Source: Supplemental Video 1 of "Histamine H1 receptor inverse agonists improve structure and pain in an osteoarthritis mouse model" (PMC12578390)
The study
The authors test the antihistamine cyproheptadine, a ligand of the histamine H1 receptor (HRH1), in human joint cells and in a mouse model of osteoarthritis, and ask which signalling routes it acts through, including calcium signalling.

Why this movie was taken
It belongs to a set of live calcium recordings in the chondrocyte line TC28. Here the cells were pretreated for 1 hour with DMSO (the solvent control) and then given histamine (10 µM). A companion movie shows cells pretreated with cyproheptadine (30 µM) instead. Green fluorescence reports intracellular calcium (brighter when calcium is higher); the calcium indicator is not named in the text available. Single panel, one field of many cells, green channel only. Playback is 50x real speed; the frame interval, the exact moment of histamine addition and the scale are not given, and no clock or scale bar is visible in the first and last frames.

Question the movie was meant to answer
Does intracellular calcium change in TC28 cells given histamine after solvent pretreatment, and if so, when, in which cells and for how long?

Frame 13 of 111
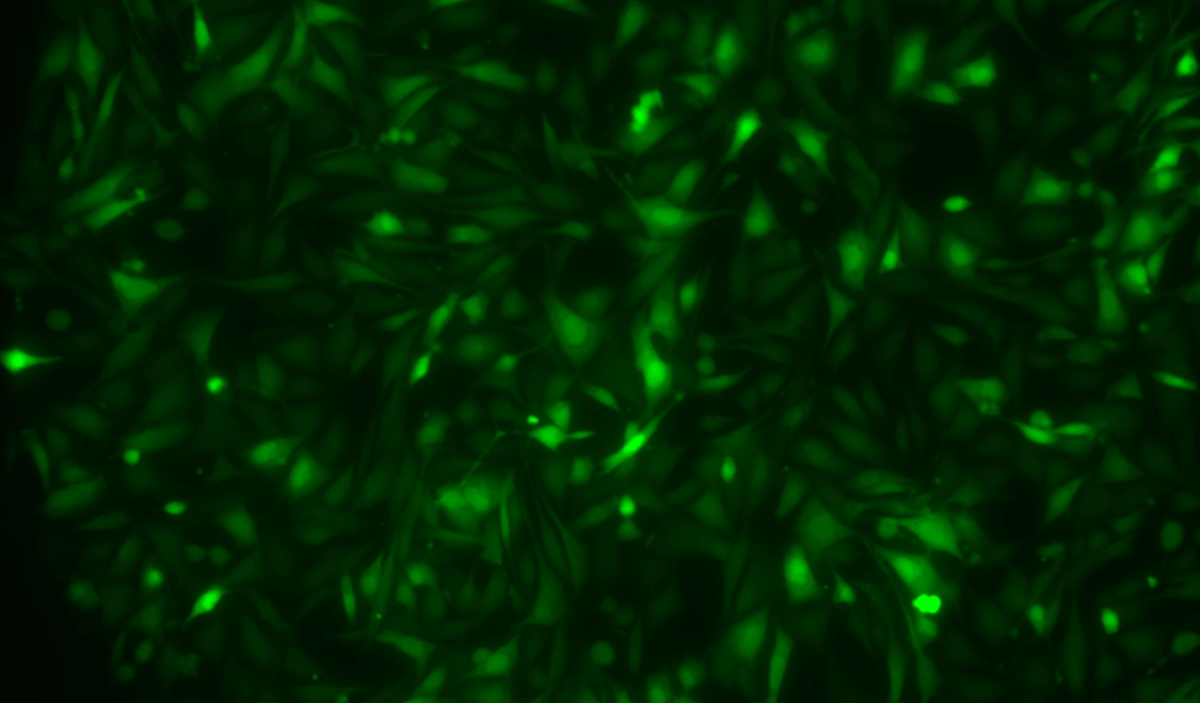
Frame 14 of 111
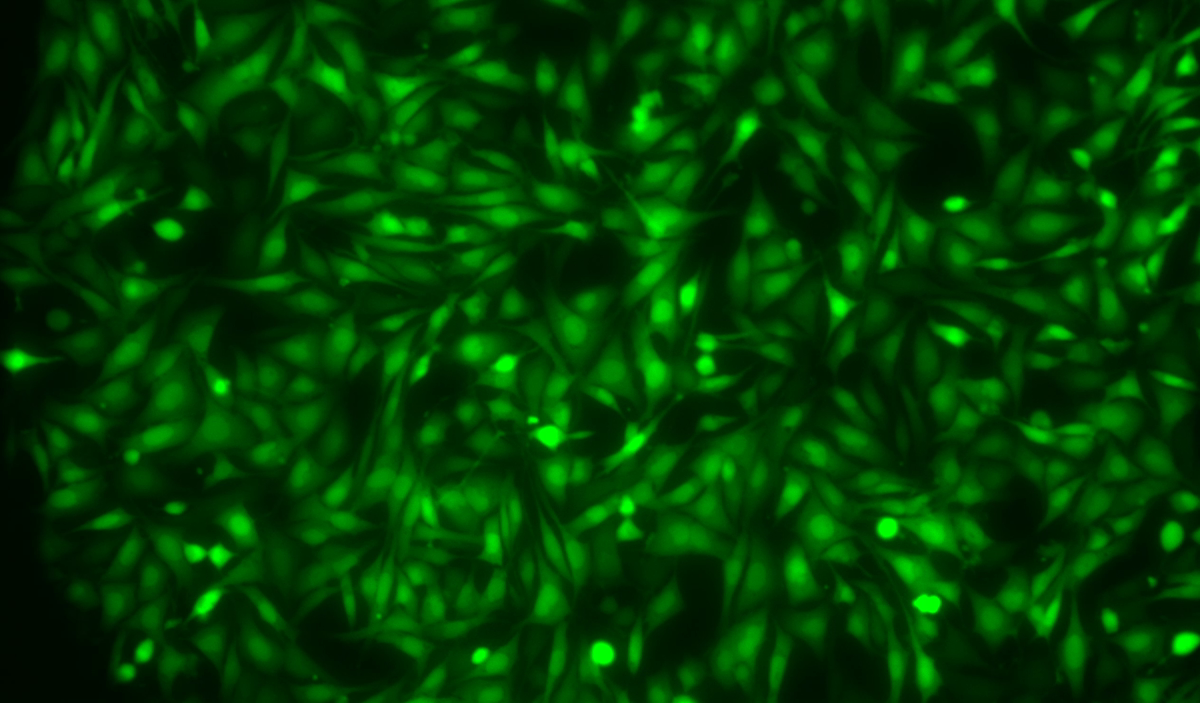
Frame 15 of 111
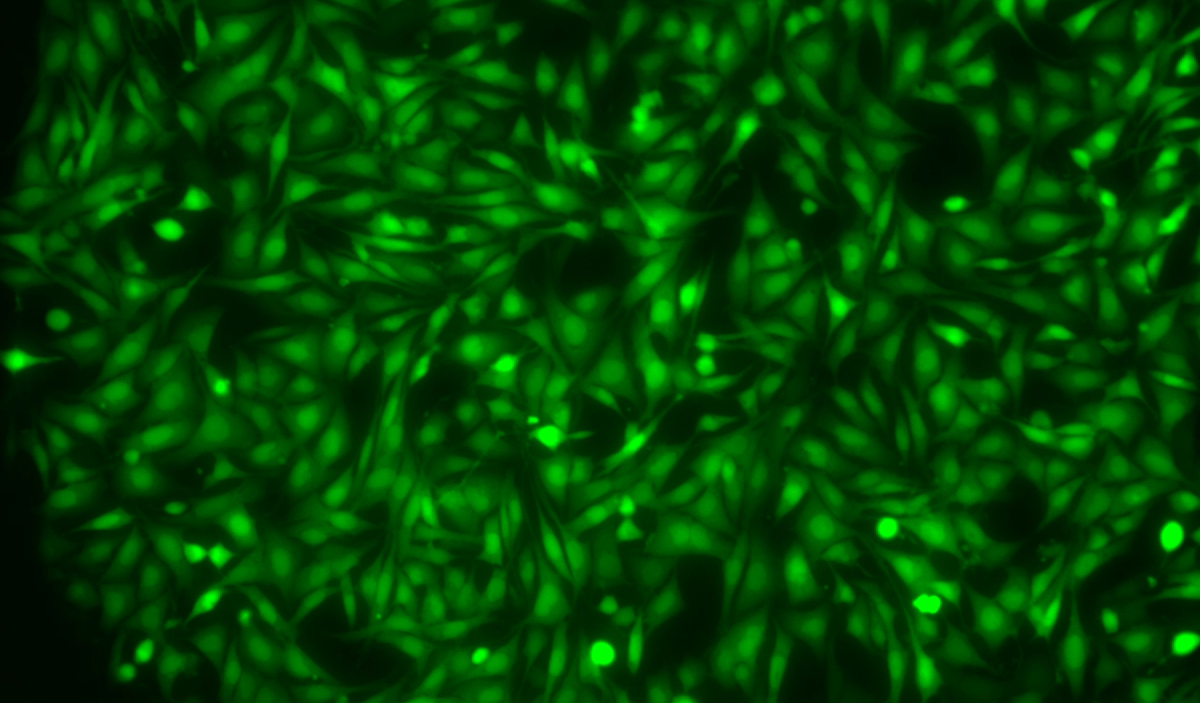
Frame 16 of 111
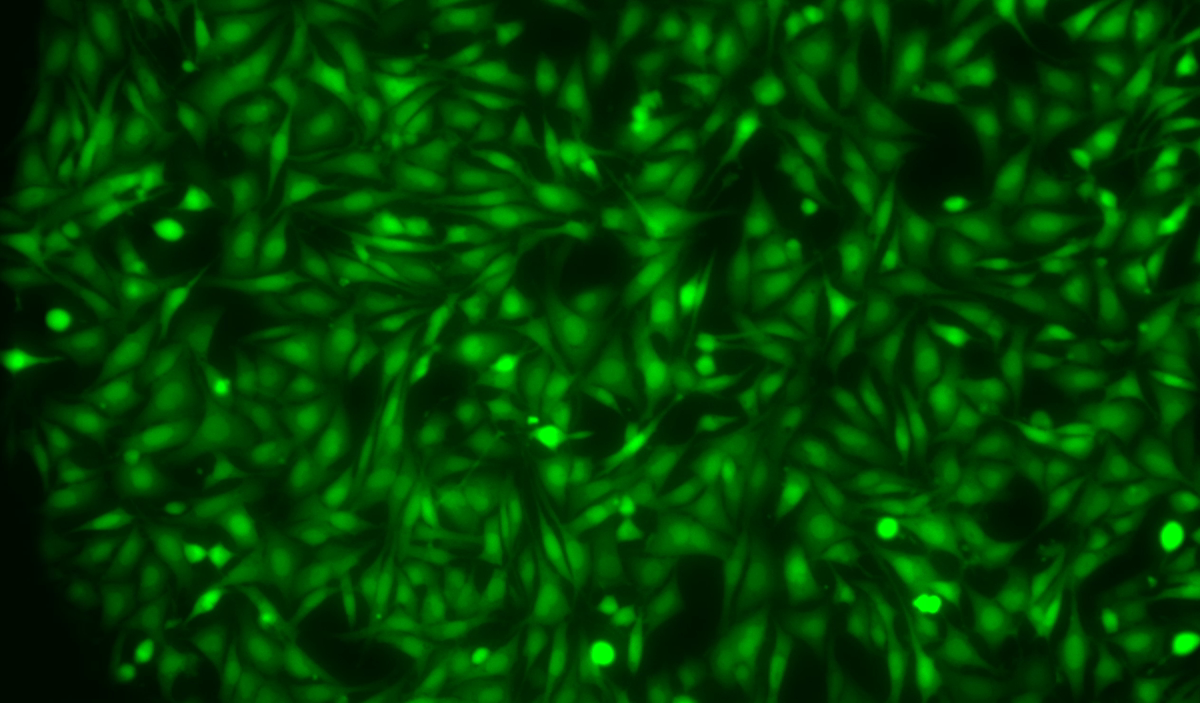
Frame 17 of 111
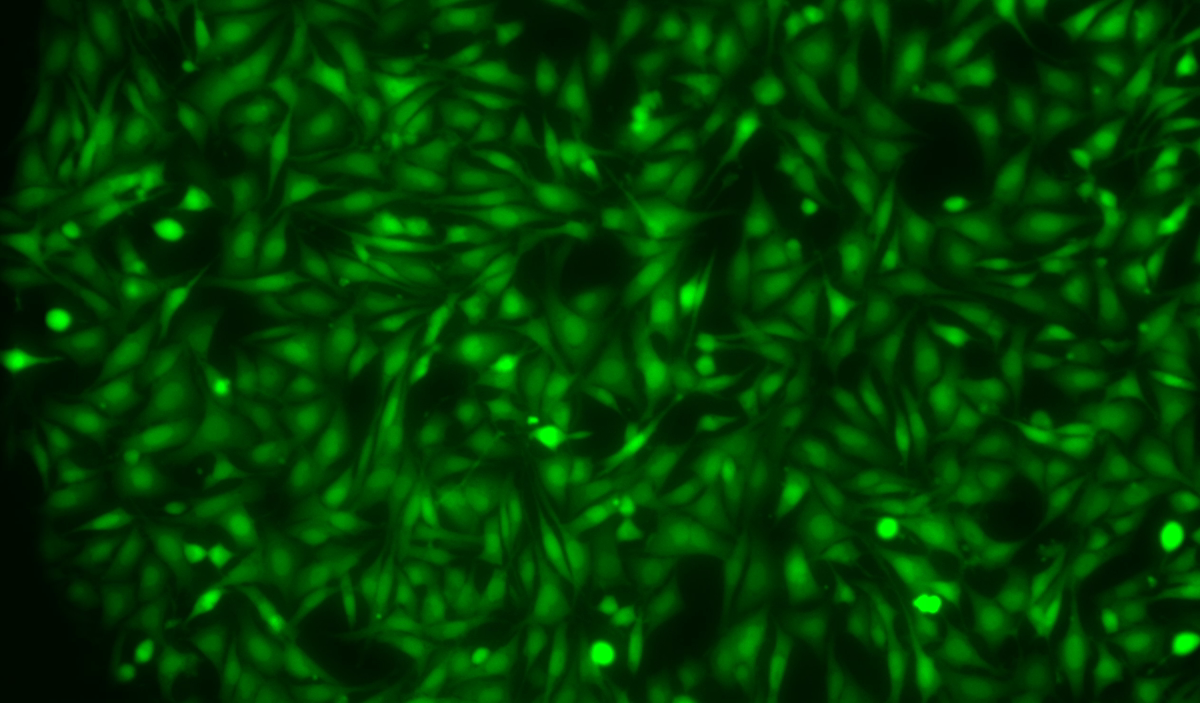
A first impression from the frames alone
The cells that fire again later seem to be mostly those that fired first at frame 13. Seen: when the secondary risers named in the notes are traced back to frame 13, most or all are already lit while many neighbours are still dark. Late rounded responders mostly give one transient and then stay quiet. The notes treat staggered onset and second rises as separate kinds of variability. Inference: one cell-intrinsic property, such as receptor number, phospholipase C activity or IP3 receptor sensitivity, could set both the latency and the chance of repeated release. Late activity would then be mostly histamine-driven in a sensitive subset, since purely spontaneous events need not favour first responders. Caveats: the named cells were chosen because they are conspicuous, the match is by eye, and early cells may simply be excitable without histamine.

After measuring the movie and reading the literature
Early calcium responders to histamine more often re-fire
In one histamine-treated field of a human cartilage cell line, 61 of 71 cells that had made most of their calcium rise by the first bright image rose again later, against 34 of 210 cells that had barely started by then.

What cannot be tested comes first: this is one histamine movie of one well, with no washout, no dose steps and no receptor or IP3 readout. The cause of the pattern is inferred, and no independent repeat exists among the paper's movies.

What is seen is strong. Almost all cells raise calcium after histamine, but some are a 3-second image ahead. Among 361 attached cells, 61 of 71 early cells later rose again, against 46 of 80 middle and 34 of 210 late cells. None of 72 cells reaching half-peak after frame 14 did so. Matched pairs for brightness, peak, area and shape gave 86% against 18%, and two other segmentations gave 74/83 against 38/240 and 69/81 against 35/239. Re-firing looks like damped oscillation, arrives sooner in early cells, and leaves a higher plateau.

The first reader's wording needs narrowing. Of 141 re-firing cells, 97 were at least a fifth of the way up at frame 13, but only 61 were past half. The remark that rounded cells respond once was not upheld: 11 of 27 compact cells rose again.

The best explanation is that cells differ in their intrinsic H1-pathway drive, which sets both delay and repeated release. Delivery by place is unlikely, because the link persists within local blocks and neighbours add nothing. Spontaneous excitability is the most serious rival: 41 of 274 solvent-only cells fire late, the same rate as late histamine cells. Early cells, however, re-fire far more often and at a common time, and were not noisier before histamine. After cyproheptadine 0 of 381 cells fire late, and the detector would have caught bumps of 0.4 F0. That fits H1 dependence but cannot separate histamine-driven from spontaneous activity. Earliness does not track decay of the first transient, and later rise tracks peak ratio and resting brightness to some degree, so a single property is not established.

The paper does not report this in the parts I checked. Figure 6F shows averages of three runs, Figure 7C is ionomycin, and the text mentions only a rapid rise. The nearest paper I opened, PMC3903530, describes reproducible, cell-specific histamine oscillations in HeLa cells and cites older work on characteristic latency. What remains new is the counted link in a chondrocyte line: a new case of a known kind.

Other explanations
1. Cells excitable without histamine (about 0.15 as main cause). For: 41 of 274 DMSO cells fire late; the same cells cannot be followed without and with histamine, and baseline is 11 frames. Against: early histamine cells re-fire at 86% versus 15% (odds ratio 35), at a common time, and pre-histamine noise is slightly lower, not higher, in early cells (rho -0.16).

2. Uneven delivery of histamine (about 0.08). For: earliness is weakly clustered (Moran 0.08, p=0.0045). Against: within-block permutation, neighbour control, and no effect of neighbours' earliness on a cell's own later rise (r=0.05, p=0.34).

3. Dye load, store content, cell size (about 0.08). For: peak ratio correlates with earliness (0.30) and with later rise (0.44), and F0 with later rise (-0.28). Against: matched pairs still 86% versus 18%. Store content itself was not measured.

4. Imaging artefact: bleed from bright neighbours, drift, saturation, compression refresh frames (about 0.03). Against: drift at most 0.1 px in tested frames, saturated cells dropped, same result without background subtraction (rho 0.58) and with two other segmentations.

5. Longer time in which to re-fire: a start about 3 s sooner is trivial against nearly 300 s of recording after addition (interval). Rejected.

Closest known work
Nearest opened: PMC3903530 (keyword passages). Same: histamine, including 10 uM, gives cell-specific, reproducible damped or sustained calcium oscillations; it cites earlier work that each cell has a characteristic amplitude, frequency, shape and latency ('fingerprints') and discusses the Rooney 1989 sensitivity idea; PLC-beta1 and beta4 contribute. Differs: HeLa cells, and the passages I read do not relate latency to re-firing; it argues that sensitivity is not the main cause of pattern type. Left as new: the counted, graded latency-to-re-firing link in a TC28 field.

PMC5199124 (keyword passages): single-cell ATP responses in MCF10A scored by latency, peak, decay and steady state, not spatially correlated, explained by pre-existing states. Differs: ATP, no re-firing link in the passages read.

PMC5646906 (keyword passages): carbachol in HEK293T cells; some detect only the onset, others spike repeatedly. No link to first-spike time in the passages read.

PMC4580325 (opened, keyword search returned no match; abstract read): cell density and store content shift HeLa histamine responses between oscillatory and transient.

PMC12354650 (abstract only): calcium oscillation and sensitivity in neutrophil-like cells. The 1988 and 1989 primary papers were not opened.

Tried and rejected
Tested and not sufficient: drift, saturation, background, segmentation choice, brightness, shape, delivery by place, neighbour bleed. Came out against or did not help: rounded-cell claim (11/27 re-fired); earliness versus first-transient decay (rho -0.01); restless cells before histamine being the early ones (slightly the reverse); strict 'most re-firers are early' (61/141 at r13>0.5). Late histamine cells and DMSO cells re-fire at the same rate (34/210 versus 41/274), but peaks of at least 1 F0 are rarer in the former (0.5% versus 5.8%), so they may be different events. The DMSO control used another segmentation and looser shape filter; the histamine movie gives the same result with that segmentation.

